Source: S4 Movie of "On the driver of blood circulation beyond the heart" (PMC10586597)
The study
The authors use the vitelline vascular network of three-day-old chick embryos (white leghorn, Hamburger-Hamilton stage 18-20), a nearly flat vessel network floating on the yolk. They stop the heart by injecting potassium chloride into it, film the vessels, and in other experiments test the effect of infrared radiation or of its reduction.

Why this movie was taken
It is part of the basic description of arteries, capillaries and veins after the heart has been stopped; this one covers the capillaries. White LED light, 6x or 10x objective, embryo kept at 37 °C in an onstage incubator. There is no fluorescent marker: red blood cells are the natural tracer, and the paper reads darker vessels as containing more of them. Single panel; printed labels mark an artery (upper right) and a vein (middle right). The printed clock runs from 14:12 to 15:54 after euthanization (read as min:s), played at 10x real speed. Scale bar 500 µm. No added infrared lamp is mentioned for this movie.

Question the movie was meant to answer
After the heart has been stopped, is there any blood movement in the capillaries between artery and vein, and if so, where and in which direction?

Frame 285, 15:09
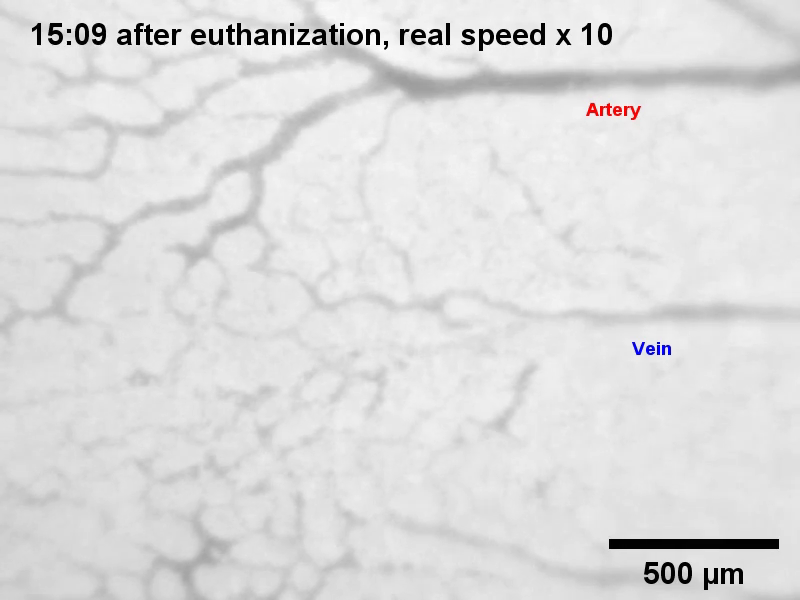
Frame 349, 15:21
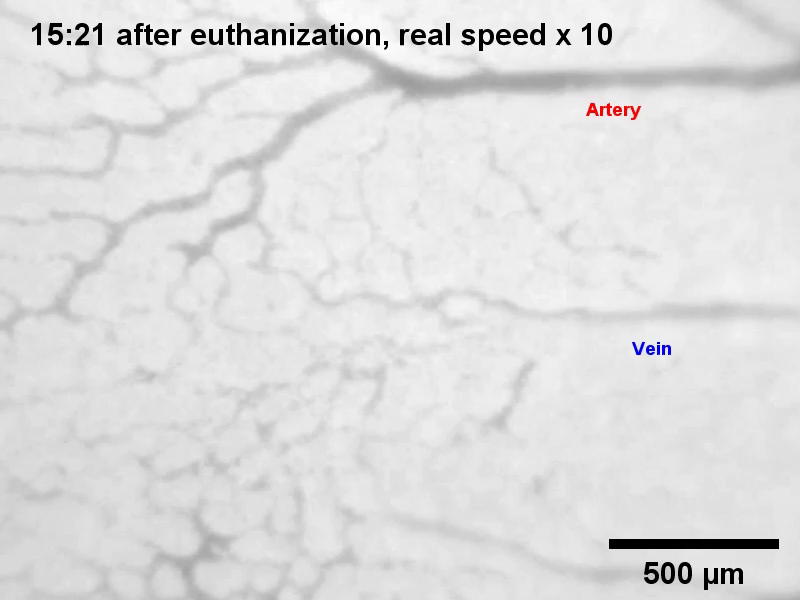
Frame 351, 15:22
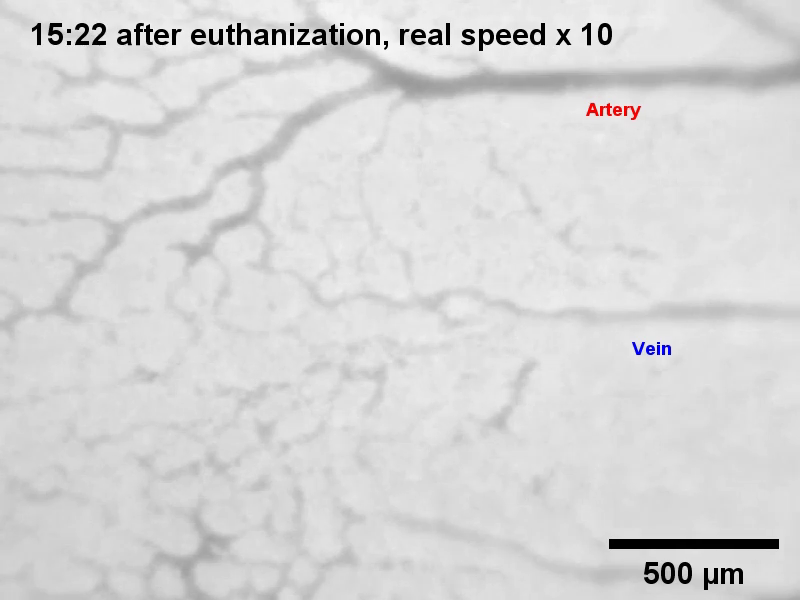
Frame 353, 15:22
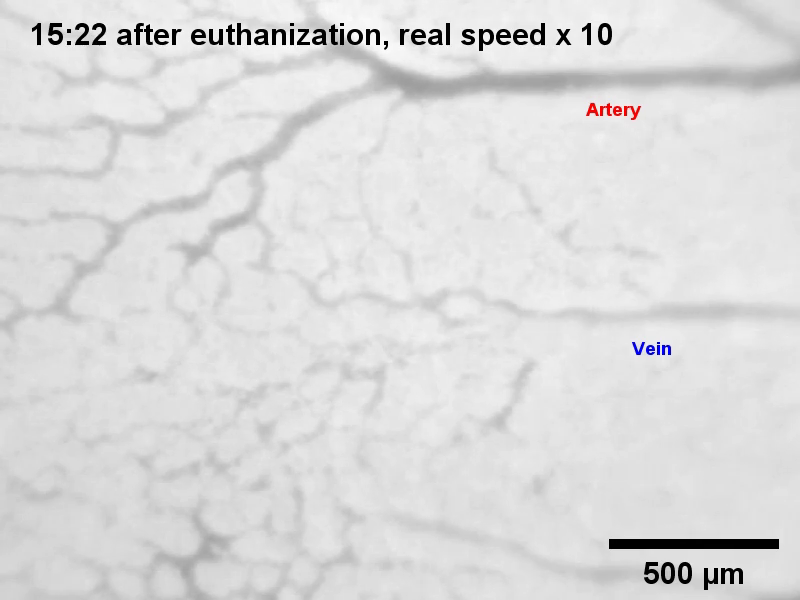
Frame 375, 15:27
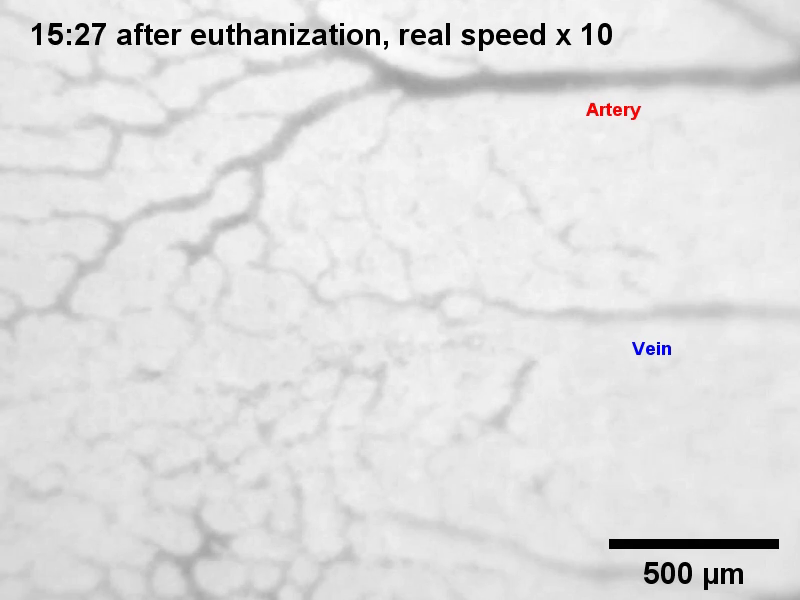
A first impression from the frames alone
The last open capillary routes speed up while their neighbours stop. The direct capillary goes from about 15 to 35 µm/s and the chain from about 14 to 30 µm/s, while the fainter parallel capillary and the lower mesh slow almost to a halt and the vein keeps its speed. In a dying pressure gradient every route should slow. Two explanations make different predictions. If a nearly constant total draw toward the embryo is shared by fewer routes, speed should rise when neighbours stop. If cell-poor blood has a lower resistance, speed should follow the local red-cell content. Narrowing of these capillaries is a third option. The near-constant venous speed fits the first best, but this is inference.

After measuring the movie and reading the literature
Two dying capillary routes quicken; cause unclear
In one chick embryo filmed about 15 minutes after its heart was stopped, blood in two of five tracked capillary routes sped up by roughly 40-50% while the other three slowed or stopped, but whether the stopping caused the speeding cannot be decided from this film.

The tests that would settle this were not available: no route was blocked, no other embryo could be tracked, and I did no independent tracking of single clumps. What follows is one embryo.

Fifteen minutes after arrest, this yolk-sac patch drains from artery to vein through a few capillaries. Of five tracked routes, two sped up and three slowed. The curved direct capillary went from 14-16 to 21-23 µm/s, stepping up near frame 270, before the window the first reader gave. It did not accelerate further and twice fell back to 14-16. The chain went from 14-18 to about 20-24, mostly around frames 366-390, across a stretch where tracking was poor. The gain is about 1.4-1.5-fold; the reported 30-35 µm/s is not the bulk speed. The parallel capillary and mesh braked near frame 282, the lower route near 366. The vein fell from 41 to 30 µm/s near frame 270, but 30 was also its starting value, and its far segment shows no clear step.

Redistribution through shared vessels is my leading reading. In two of two stopping events a survivor quickened close in time. But much speaks against certainty. The direct capillary's step is not later than its neighbours' stop. When the parallel capillary slowed earlier (frames 78-120 and 174-198), the survivors did not quicken. The lower route did not gain at the first event. Correlations before the first stop are weak. A rough flow balance matched at that event but agreed in direction in only two of five transitions, so I no longer use it as support. The chain's feeding branch narrowed upstream without speeding up over its whole path. Control paths in tissue reach correlations of 0.35, so weak windows are insecure.

Dilution is nearly as good. Red-cell density fell as both survivors sped up, and in the chain speed follows density late on (r -0.58 to -0.78). A step model beats density only narrowly, with one extra parameter. Against dilution, the direct capillary diluted before and after its step without speeding up, and the lower route diluted while slowing. Narrowing explains at most part of the direct capillary's middle section.

The parts of the paper read report only persistence and direction. Coupling between parallel microvessels is known, and in mouse cortex a stall slightly lowers neighbouring flux on average. What is seen: unequal speed changes across five routes. What is untested: cause, pressure and driving mechanism.

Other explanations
1) Dilution lowers resistance, about 30%. For: direct mid-section OD falls 23.6 to 16.9 (x1000) at its step; chain upstream OD 38 to 21 as it speeds up; chain speed-OD r after 290 is -0.78 raw, -0.58 contrast-equalised; own OD explains much of the variance in both (direct residual 450 to 244, chain 416 to 173). A step fits slightly better (217, 113) but has one more free parameter, so this is not decisive. Against: direct upstream OD fell 32 to 25 before its step without a rise; later dilution brought no further rise (r 0.00-0.28); the lower route diluted and slowed.
2) Measurement bias toward sparse, fast clumps, about 12%. It likely explains the reader's 35 and 30. Contrast-equalised tracking keeps a smaller rise but disagrees in some windows (direct 16 vs 27 at 354, 18 vs 11 at 438; chain 18 vs 28 at 366).
3) Narrowing, about 5%. Direct mid-section 28 to 25 µm (about 20% area) is part of its rise; direct upstream and chain do not narrow.
4) Movement or disturbance near frames 240-280 altering the network, about 8%; not excluded.
5) Capillaries driving themselves (authors' mechanism) could also be coupled through shared vessels; not distinguishable here.

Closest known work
Nearest opened: PMC5747476 (passages), embryonic zebrafish trunk: red cells raise a vessel's resistance and pressure feedback alters flow among parallel microvessels. Same principle; differs in beating heart and transient cell-scale occlusion.
PMC12340613 (passages), mouse cortex: nearby flux fell on average 4% during a stall, a few capillaries rose; so a neighbour speed-up is not the general outcome.
PMC9547063 (passages): flow steal when a capillary dilates, the inverse manipulation.
PMC7571285 (passages): in vitro networks, dilating one channel redistributes cells.
PMC10586597 (opened): same movie, persistence and direction only.
Abstract openings only: PMC6750893, PMC3795766, PMC2866318.
Left as new: only that, in one arrested embryo, two routes quickened as three slowed. Nine searches limited to open PMC titles and abstracts found no report of it (39 and related).

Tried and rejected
Late reversal in parallel and mesh: rejected, control paths give similar values.
Splice or frame-rate artefact: rejected, opposite changes in the same frames.
Constant total draw: weakened, not excluded. Vein falls 41 to 30 at the first event but only to its starting value.
Flow balance as proof of redistribution: withdrawn, same direction in 2 of 5 transitions.
Narrowing as whole cause: rejected for upstream direct and chain segments.
S3 replicate: first script failed; rerun dominated by flicker.
Cells lost while plasma runs on: streaks brake in parallel and mesh, but plasma flow after about frame 340 cannot be seen.

